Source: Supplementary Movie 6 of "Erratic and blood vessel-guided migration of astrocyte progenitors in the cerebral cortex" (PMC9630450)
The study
The authors label cells born in the ventricular zone of the embryonic mouse cortex by in utero electroporation, then follow their movements and fate by time-lapse imaging.

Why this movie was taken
It is one of the slice-culture recordings made to view labelled progenitors and blood vessels together. Flt1-DsRed embryos (DsRed in vascular endothelial cells) were electroporated at embryonic day 15 with Cre-dependent EGFP and membrane-bound LynEGFP plasmids plus Nestin-Cre, which preferentially labels astrocyte progenitors and shows whole-cell shape. Imaging began the next day. No gene was disrupted. Green is GFP; magenta is taken to be DsRed (vessels), as the movie has no colour key. Single panel. By the general methods, slices are 250 µm coronal sections and each confocal image merges about 10 planes (about 50 µm). The printed clock runs from 00:00 to 18:30, read as hours:minutes, about 30 min per frame. No scale bar.

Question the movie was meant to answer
How do labelled cells and nearby blood vessels behave relative to each other over time, and does the arrangement of either change?

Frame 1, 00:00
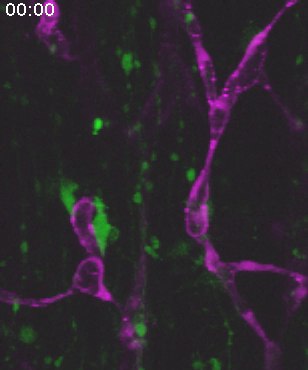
This cortical slice holds two tissues that are being built at the same time. Progenitors born in the ventricular zone move out through the wall, while endothelial cells extend and join into a vascular network. In vivo, vessels supply oxygen and secreted cues, and astrocytes later wrap them with endfeet. The recording asks whether progenitors, mostly of the astrocyte lineage given the Nestin-Cre labelling, use vessels as a substrate earlier than that, and whether either partner rearranges. A slice has no blood flow, so any vessel remodelling here happens without normal shear and pressure.

At the start, the endothelium is already a branched network. DsRed outlines walls around darker, probably luminal spaces, and thin strands link the wider segments. Two GFP-filled cell bodies flank one rounded vessel segment. The larger is spindle-shaped and tapers along the wall toward the next vessel loop, as a cell aligned with or migrating along a vessel might, though one frame cannot show movement. Since about 50 µm of depth is merged, apparent contact could be overlap. Faint, roughly parallel GFP strands are probably radial or other thin processes. The many small GFP spots could be process fragments, varicosities or debris, so I would not count them as cells.

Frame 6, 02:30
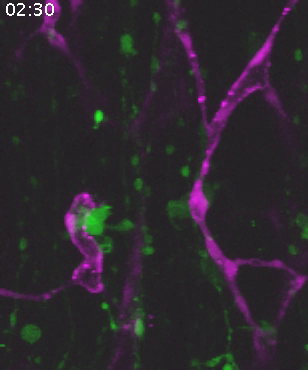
The brightest labelled progenitors stay with the same vessel segment but reshape around it instead of moving off along it. By 00:30 the GFP body on the far side arches over the rounded vessel end. It then overlaps the wall, and by 02:00 the signal is one compact, ruffled mass on the opposite flank. This could be two cells crowding together or one cell pulling itself around the vessel, so my count of two is uncertain. The taper toward the next loop, which I read as possible migration, was withdrawn. At 02:30 a swollen-tipped process points away from the vessel, perhaps probing for a new path. A fainter cell shifts a short way along the neighbouring vessel and then stays beside it.

The endothelium also remodels. Several dark lumens narrow, probably partly from absent flow pressure, though focal drift could contribute. The two rounded segments become a more continuous tube, whose blind end points fine DsRed spikes toward the clustered progenitors from 00:30 on. They resemble the filopodia with which endothelial tip cells explore, so this end is perhaps a sprout rather than a cut vessel. A separate stub tapers into a longer strand that meets a faint, probably deeper, DsRed network.

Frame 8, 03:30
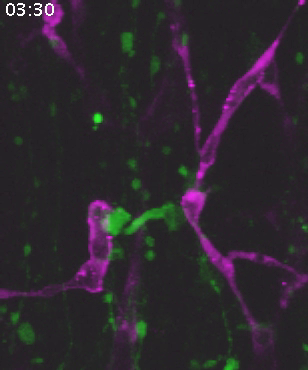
The clustered progenitors appear to part: one stays on its vessel while a second stretches across the gap toward the next one. The swollen-tipped process seen at 02:30 thickens and bends by 03:00. At 03:30 it is a long GFP-filled body, apparently separate from the remaining cell, with its far end overlapping or touching the fainter cell beside the neighbouring vessel. This favours my earlier count of two cells, and rapid migration not guided along a vessel. A thick process whose link to its cell lies out of focus remains possible.

The first vessel straightens and its upper part swings toward the gap. The remaining progenitor moves with the wall while nearby GFP spots hardly move, suggesting adhesion, perhaps through matrix or integrins, rather than chance overlap. Endothelial remodelling continues: the strand at this vessel's base widens, and the fork in the neighbouring network shifts toward its bulge.

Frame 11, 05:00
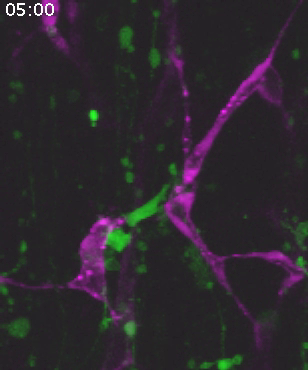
The two progenitors settle into different behaviours: one stays attached to its vessel while the other holds a stretched shape across the gap and probes the next vessel. The stretched body's leading end is broad and forked at 04:00, then narrows to a taper near the neck of that vessel, suggesting protrusions that extend and are withdrawn. A thin GFP bridge joins the two bodies at 04:00 and 04:30 and is gone by 05:00, so my 03:30 separation was premature or they touched again. The bridge could be a trailing process, a cell-cell contact or, less surely, a link between daughter cells.

The endothelium now reaches into the gap from both sides. The first vessel's upper end leans in and extends a protrusion to the stretched body's rear. The neighbouring vessel's bulge puts out a short DsRed spike at 04:30, which by 05:00 is a fine thread along that body's flank. In other developing CNS tissue, filopodia of approaching capillaries meet before the vessels join (PMC6557217), so a connection may be starting here. The bulge opens into a lumen-like loop as its neck thins. The distance between the vessels is now less than half that at 02:30, far more than the surrounding spots drift, so rearranging endothelium may carry contacts toward progenitors. The gap was never vessel-free: a faint, probably deeper DsRed strand crosses it, and the fine strand linking it to the first vessel's base thickens.

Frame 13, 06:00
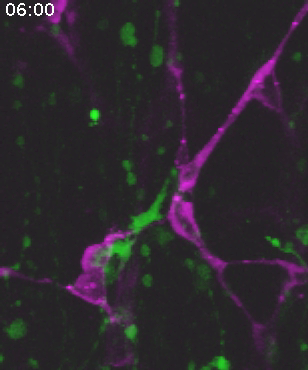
The endothelium now bridges the gap that the stretched progenitor spans. By 05:30 the first vessel's protrusion and the thread from the neighbouring bulge form one unbroken, very fine DsRed line along that cell's flank, and at 06:00 the line is brighter. This suggests an early sprout connection, probably made by endothelial processes that met from both sides. The progenitor crossed the gap first, so it could guide the sprout or merely share its path, and merged depth could still fake the join.

The progenitor itself is exploring rather than advancing: its thick, blunt front of 05:30 becomes a slender process along the vessel neck by 06:00, with a short side spike toward the bulge and a wider rear. Its partner spreads over the first vessel, extending thin processes, one toward the stretched cell, so contact may be renewed.

The first vessel develops a waist below a rounded upper pocket. Elsewhere, the loop below the neighbouring fork stays closed, but its upper limb narrows to about half its earlier width, so thinning accompanies bridging in the same network.

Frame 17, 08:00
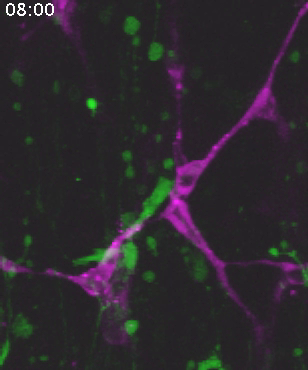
The stretched progenitor stops probing and moves its bulk up against the neighbouring vessel while the endothelial bridge strengthens behind it. Its slender leading process widens by 07:00 into a blunt rod touching or overlapping the vessel neck, and holds there as its rear thins, probably because the cell body flows into the process. My 06:00 reading of exploring rather than advancing therefore described only a pause.

The first vessel's rounded pocket narrows into a taper, and its sprout thickens and lies along the progenitor's tail by 07:30. By 08:00 the neighbouring vessel's bulge has narrowed and points a corner toward this sprout, still joined to it by the fine DsRed thread. The thread persists in every frame since 05:30, which supports a real connection, perhaps under tension, but not an open lumen. The faint strand that crossed the gap dims above the sprout, through regression or loss of focus.

The partner straddles the first vessel: a spike emerges on the far side at 06:30, draws back onto the vessel at 07:00, then returns and branches, while its near-side processes retract into a compact lobe. Adhesion thus persists despite active protrusion. The loop below the fork dims along one side, which could be regression or focal drift.

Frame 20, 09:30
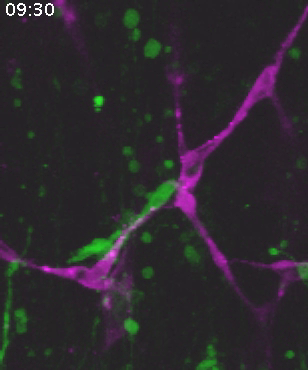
The partner progenitor pulls itself across the first vessel and re-forms as a cell lying along the new sprout. Its near-side lobe shrinks at 08:30 and is gone by 09:00 while the far side swells, as expected if the cytoplasm flowed across. By 09:30 it is a spindle whose process follows the sprout toward the other progenitor's tail. The lobe could instead have been a separate cell leaving focus. The other progenitor keeps its broad front at the neighbouring vessel's neck, so both now line the same bridge.

The endothelium reroutes: the first vessel's bulky base flattens into a wedge that runs more directly from the side strand into the longer, straighter sprout, while the fainter tube beneath it remains. A DsRed-bright spot forms on the thread to the neighbouring vessel's corner at 09:00 and 09:30, and a second fine line seems to run higher, to the neck. The sprout may therefore be attached at two points, still without a visible lumen. Below the neck, that vessel's lumen closes into a compact swelling, perhaps an endothelial cell body shifting toward the junction.

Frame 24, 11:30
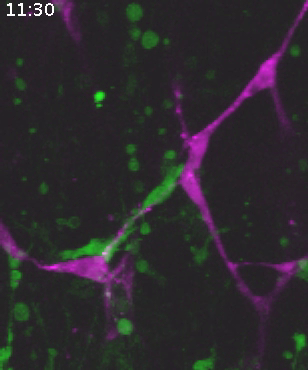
The endothelial bridge thins but holds while both progenitors stay on it, so their attachment does not depend on a thickening sprout. The lower attachment to the neighbouring vessel's corner disappears by 10:00, and the DsRed thread now runs straight to that vessel's neck, unbroken through 11:30. The sprout narrows by about a third to an uneven strand beyond a solid, wedge-shaped base, as if endothelial cytoplasm were drawing back toward the base while leaving the connection in place.

The stretched progenitor's front narrows to a fine contact at 10:30, seems nearly detached at 11:00, then lies along the vessel wall again by 11:30. Its partner rounds up at the sprout base, sends ruffled processes across it at 10:30–11:00, and partly withdraws them while elongating along the first vessel.

Elsewhere the neighbouring vessel's neck becomes continuous as its small gaps close. Its beaded upper strand shortens toward the fork, with only a dim column left above it, and the loop below regains its dim side. Pruning and joining, or focal drift, could explain this.

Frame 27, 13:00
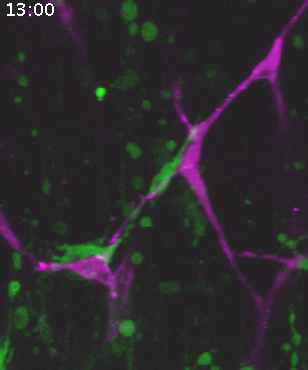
The stretched progenitor resumes moving along the endothelium, now using the neighbouring vessel as a track. From the wall contact at 11:30 it sends a slender process up the neck by 12:00; the tip reaches the fork below the beaded strand by 12:30 and still overlaps it at 13:00. The thicker cell body barely follows, so this is leading-process extension, probably adhesion-dependent, rather than whole-cell migration.

The DsRed thread along this cell's flank still runs unbroken to the neighbouring vessel's corner and is brighter than at 11:30, so the connection is being reinforced even though the sprout remains thin, with no visible lumen. The partner stays on the first vessel, fraying into parallel processes along it while its GFP on the sprout recedes by 13:00.

The endothelium keeps shifting: the swelling farther along the neighbouring vessel elongates away from the fork, perhaps a migrating endothelial cell body, and the first vessel's side strand thins to a near-gap, possibly retracting. The upper limb of the loop below the fork becomes a thin strand that seems to pull away at one end, as a segment being pruned might.

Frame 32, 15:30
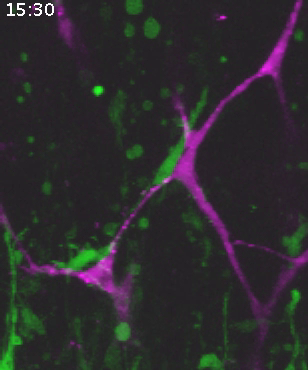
The stretched progenitor now brings its cell body along behind its leading process, moving from the sprout onto the neighbouring vessel, so the extension at 13:00 became slow whole-cell migration. Its tail along the sprout thins to a barely visible GFP line by about 14:30, and by 15:30 the body lies beside the vessel neck. At the fork its front passes the junction at 14:00, splits or loops around the beaded strand at 14:30–15:00, then resolves into one longer process between the two branches. That looks like sampling of alternative routes, and the tip now appears to leave the vessel surface.

The cell's departure exposes the sprout, a thin DsRed strand that still runs unbroken to the neighbouring vessel's corner and is brighter than at 13:00. With GFP out of the way, this is the clearest view of the connection, though no lumen is visible. The first vessel's side strand also becomes continuous again, so its near-gap was not lasting retraction.

The partner withdraws most of its parallel processes and compacts by 15:00, still attached at the sprout base.

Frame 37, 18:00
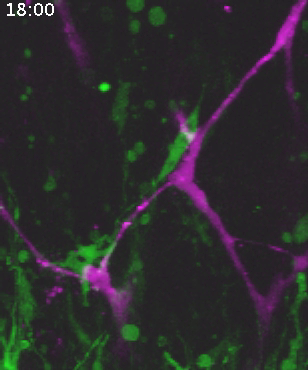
The two progenitors now hold their places on the endothelium while their processes keep testing it and each other. The partner's compaction at 15:30 was only a pause: by 16:30 it is multipolar, and a fine process alongside the sprout extends to, or close to, the other progenitor's rear. At 17:00 its body stands off the vessel on separate feet, touching or overlapping the side strand, sprout base and sprout. From 17:30 a process crosses the base and lengthens on the far side, so adhesion seems concentrated at a few points that can be swapped without detachment.

The other progenitor's migration stalls beside the neck. Its free leading process thins by 16:00. At 17:00 a GFP-outlined loop encircles the tip of the beaded strand, then slides toward the fork and becomes a tapered process by 18:00, so its departure from the vessel was brief. Its rear is active too, with a short tuft at 17:00 and a hooked process at 17:30.

The sprout stays continuous, though beaded. Its wedge-shaped base rounds up, probably as endothelial cytoplasm gathers there, and the side strand loses a short spur. DsRed fragments then appear nearby, perhaps shed during pruning or newly in focus.

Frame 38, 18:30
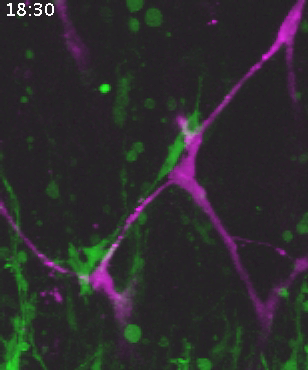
The recording ends with both progenitors still attached to the endothelium and still reshaping. The partner now grips the side strand beside the sprout base: its far-side process shortens and broadens into a foot, while its body opens into two arms, one free and one tapering along the sprout toward the other progenitor's faint tail. This supports adhesion at a few points with protrusion elsewhere. The other progenitor's body hardly moves; GFP overlaps the fork while a fine process reaches beyond it, so its front is anchored yet still exploring.

The sprout stays continuous and looks straighter, perhaps under tension, but shows no lumen. The side strand dims where the partner crosses it, so thinning there and masking by GFP cannot be separated.

Over 18.5 hours, one progenitor transferred between vessels while the other stayed, and the endothelium remodelled around both. Whether either cell guided the sprout remains untested, as does whether these contacts become astrocyte endfeet.

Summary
In this cortical slice, labelled progenitors, probably mostly of the astrocyte lineage, move by extending and withdrawing processes, while endothelial cells rearrange the vessels they touch. At 00:00, two GFP-filled bodies flank one vessel, although merged depth makes contact provisional. They crowd together by 02:30 and part around 03:30. One stretches across a gap that holds only a faint, probably deeper DsRed strand, reaches the neighbouring vessel by about 08:00, extends a process to its fork by 12:30–13:00, and brings its cell body alongside by 15:30. The other stays on the first vessel, crossing it around 09:00 and changing its contact points until 18:30.

Meanwhile, the first vessel's blind end points fine spikes toward the progenitors from 00:30 and leans into the gap. By 05:00 it sends out a sprout while the neighbouring vessel sends a thread the other way. They form one unbroken DsRed line at 05:30, which persists to 18:30. The sprout thickens, thins by 11:30 and then brightens as a narrow strand, without a visible lumen. Elsewhere, wide lumen-like spaces narrow, a beaded branch shortens and one limb of a small loop thins. The slice has no blood flow, which may contribute to the narrowing.

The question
The movie answers this partly. Both arrangements change. Labelled cells remain beside endothelium for hours while remodelling their processes: one transfers between vessels (00:00, 05:00, 13:00, 18:30), and the other remains with its original vessel. Vessels also move and apparently become linked: at 00:00 no DsRed strand joins the two vessels directly, a very fine one does by 05:30, and it is brighter at 18:30. The crossing at 03:30–04:00 precedes the visible bridge, so that cell did not simply follow an existing vessel. Endothelial spikes were already pointing its way, so neither partner clearly led. Two cells in one field, without perturbation, cannot show whether progenitors guide the sprout, follow it or share its path. A second slice of the study (Supplementary Movie 7) shows a similar order, with labelled processes lying between two vessel ends before DsRed joins them at about 15:30; that is also unperturbed. Merged depth leaves true contact unproven.

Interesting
1. The progenitor spans the gap before the endothelium does, and the endothelium then grows in from both sides. Meeting filopodia precede capillary joining elsewhere in the CNS (PMC6557217), and NG2 glia sit at sprout tips and fusion points in embryonic mouse brain (PMC4764555). The progenitor could likewise act as a scaffold or release an attractant such as VEGF; alternatively, both could follow one cue. The order is clear, causality is not. Ablating the spanning cell at about 04:00, before the threads meet, with unlabelled-cell ablation as control, would test it.

2. The beaded branch above the fork is long at 00:00, a stub at 13:00 and less than half that length at 18:30. This suggests pruning, although a dim column above it until about 11:30 hints that part of it slipped out of focus; I am moderately sure. In mouse retina, regressing vessels retract their endothelium and leave collagen IV sleeves (PMC4401640). Full z-stacks with a collagen IV stain could reveal such sleeves, and fixed embryos would show whether pruning occurs with flow.

3. The resident progenitor exchanges protrusions, yet stays attached as its vessel shifts. By 18:30 it holds a broad foot on the side strand, suggesting a few replaceable adhesions. Persistence is well supported, the mechanism is a guess. Blocking integrins, with labelled focal adhesions imaged at shorter intervals, would test this; longer tracking with aquaporin-4 staining could ask whether such feet become endfeet.

